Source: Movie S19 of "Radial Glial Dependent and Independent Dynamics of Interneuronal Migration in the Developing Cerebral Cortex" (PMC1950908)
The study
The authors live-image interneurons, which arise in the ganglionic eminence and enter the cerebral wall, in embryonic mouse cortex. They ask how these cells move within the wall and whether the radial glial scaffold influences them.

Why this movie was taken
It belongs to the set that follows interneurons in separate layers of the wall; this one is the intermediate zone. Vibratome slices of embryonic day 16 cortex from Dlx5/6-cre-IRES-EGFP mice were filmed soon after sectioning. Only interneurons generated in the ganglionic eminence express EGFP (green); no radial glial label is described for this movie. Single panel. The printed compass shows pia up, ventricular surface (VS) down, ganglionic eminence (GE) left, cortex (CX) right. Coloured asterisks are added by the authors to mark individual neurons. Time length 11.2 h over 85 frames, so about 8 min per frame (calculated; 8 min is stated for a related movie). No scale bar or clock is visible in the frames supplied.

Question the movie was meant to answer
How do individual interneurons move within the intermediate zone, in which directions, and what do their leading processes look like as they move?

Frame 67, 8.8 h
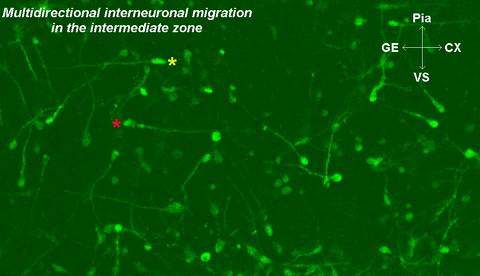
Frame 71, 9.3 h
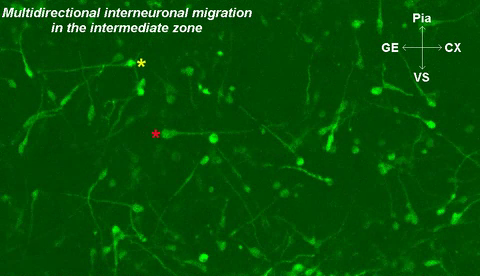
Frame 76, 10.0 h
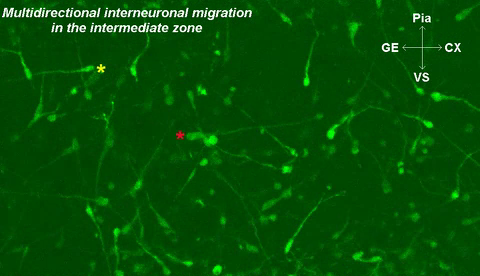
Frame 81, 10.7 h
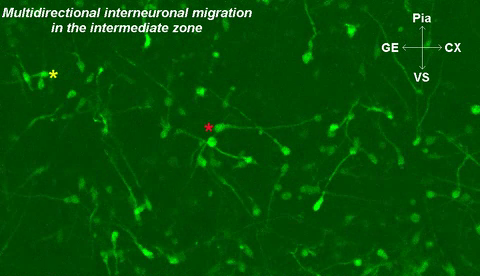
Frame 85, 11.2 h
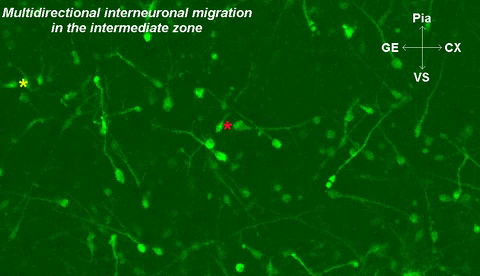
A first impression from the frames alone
The halted process tip coincides with a round cell that was already there, so its 'swelling' may be a contacted cell. The notes read the bright bulb where the tip stopped as a swelling of the process. A dim round body is visible near that site from about 1.5 h and again at 8.9–9.3 h, before the process arrives, and it shifts together with the other stationary landmarks. The process grows quickly until it meets this body, then holds there for about an hour while the soma catches up. Inference: growth may stop on contact with a stationary cell, which could serve as an anchor. The bulb may not belong to the starred neuron at all.

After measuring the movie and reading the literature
Apparent swollen tip is a body already there
In one migrating nerve cell, the bright knob at the end of its leading process is a small round body that had been there for hours, and a faint line seems to continue past it, so this movie does not show that touching the body stopped growth.

The tests that would settle this, a depth series, a label separating tip from body, and removal of the body, cannot be run on this movie. What follows is one event in one 2D recording.

A cortex-bound interneuron in the intermediate zone sends out a long, thin process that appears to end in a bright bulb. The first reader suspected that the bulb is a separate cell already in place and that touching it stopped growth. The first half holds; the second is not supported.

The bulb is a small round GFP-positive body seen from the start and tracked in 74 of 74 frames from 12 to 85. It does not jump when the process arrives. Whether it is a living cell, a dying one or debris is unknown.

One measurement sits awkwardly with simple overlap. The body brightens by about 24 grey levels within two frames of arrival, while four control bodies change by 7 or less. It had been equally bright until about frame 57, then dimmed with no process arriving. Yet an earlier process crossing it added no light. Tip material on the body, or a change in its depth, may contribute.

Does growth stop there? The tip approaches at roughly 8 pixels per frame. Afterwards a faint line continues on the far side to about 20 pixels, detected in 8 of 9 frames after arrival and 0 of 12 before. In Movie S20, another encoding of the same recording, the counts are 7 of 9 and 0 of 12. The line is missing in frame 79 and may be partly a neighbour's branch. Growth does slow at the end, beyond the body.

In three of three other crossings that I examined, processes moved on without a stop: this process past two other bodies, and another neuron's process and soma past this same body. They were not chosen systematically, and contact is unproven in all. The body moved only 1-2 pixels relative to neighbours as the soma closed in, giving no sign of an anchor.

There is no independent repeat. The paper describes pausing and passage at radial glia, and growth-cone or club-like tips in stills, but not this event; its own contact claim in Fig S1 uses orthogonal line scans that are lacking here. Later work describes pauses as part of the cell's own movement cycle, but that is untested here.

What remains is a caution: where about 7% of random points lie within 4 pixels of a detected spot, a bulb in a single frame may be a superposition.

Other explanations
1) Contact-induced stop or anchoring (first reader), about 0.1. For: arrival and brightness step coincide; the soma goes on advancing; growth slows soon after. Against: line beyond in 8 of 9 frames; 3 of 3 other crossings without a stop; the body moves only about 1-2 px relative to neighbours as the soma closes in.
2) True swelling of the tip: about 0.05 as the whole bulb, about 0.3 as a contribution. For: step of 6.4 SD; advancing tip itself bright (about 16-26, frames 72-75). Against: round object of the same size and brightness in frames 18-56.
3) Body's own change in depth or brightness at frame 76, about 0.3 as a contribution. For: it dimmed at 57-58 without any arriving process and returns to its former level. Against: the timing coincides with arrival, and control bodies show no matching step.
4) Growth ends for the cell's own reasons (ordinary extension and soma catch-up cycle). Fits slowing about 20 px beyond the body; untested.
5) The far-side line is a branch of the bright neighbour, about 0.25. For: faint, flickering, near that cell, ambiguous in frames 84-85. Against: absent in 0 of 12 earlier frames, collinear with the process.
6) Chance meeting: about 7% of random points lie within 4 px of a detected spot, so such overlaps are expected over many tips.

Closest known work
Nearest: PMC1950908 (source, opened): interneurons pause, attach or mostly pass on contact with radial glia. Same cells and slices; different partner, and migration rather than tip growth is scored. What is left as new: only the caution that one bulb in S19 is a pre-existing body.
PMC7642122 (opened, passages): same mouse line; branching, swellings and pauses of about 31 min between somal moves, without invoking contact. PMC5847171 (opened, passages): cell-intrinsic control of pausing; close apposition of interneuron processes to intermediate progenitors, no tip arrest in the passages read. PMC7523180 (opened, passages): N-cadherin in attachment, traction and interneuron motility, the frame for an anchor idea. PMC4522564 and PMC3236753 (search abstracts only, not opened): interneurons on N-cadherin; multidirectional migration in vivo.

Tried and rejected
Drift as the cause: rejected by anchored crops and vectors. Repeated or spliced frames: no near-duplicates, flat mean intensity. Global gain or focus step at frame 76: control bodies did not step comparably. S20 as a replicate: same recording. Automatic persistence scan: contaminated by labels, not used. Track of the second body in the column: captured by a passing neuron, not used. Frames 68-72 beyond the body: contaminated by a bright neighbour, excluded from the before-arrival count. Seven literature searches found no direct match (24, 25 and 26 are the first three).

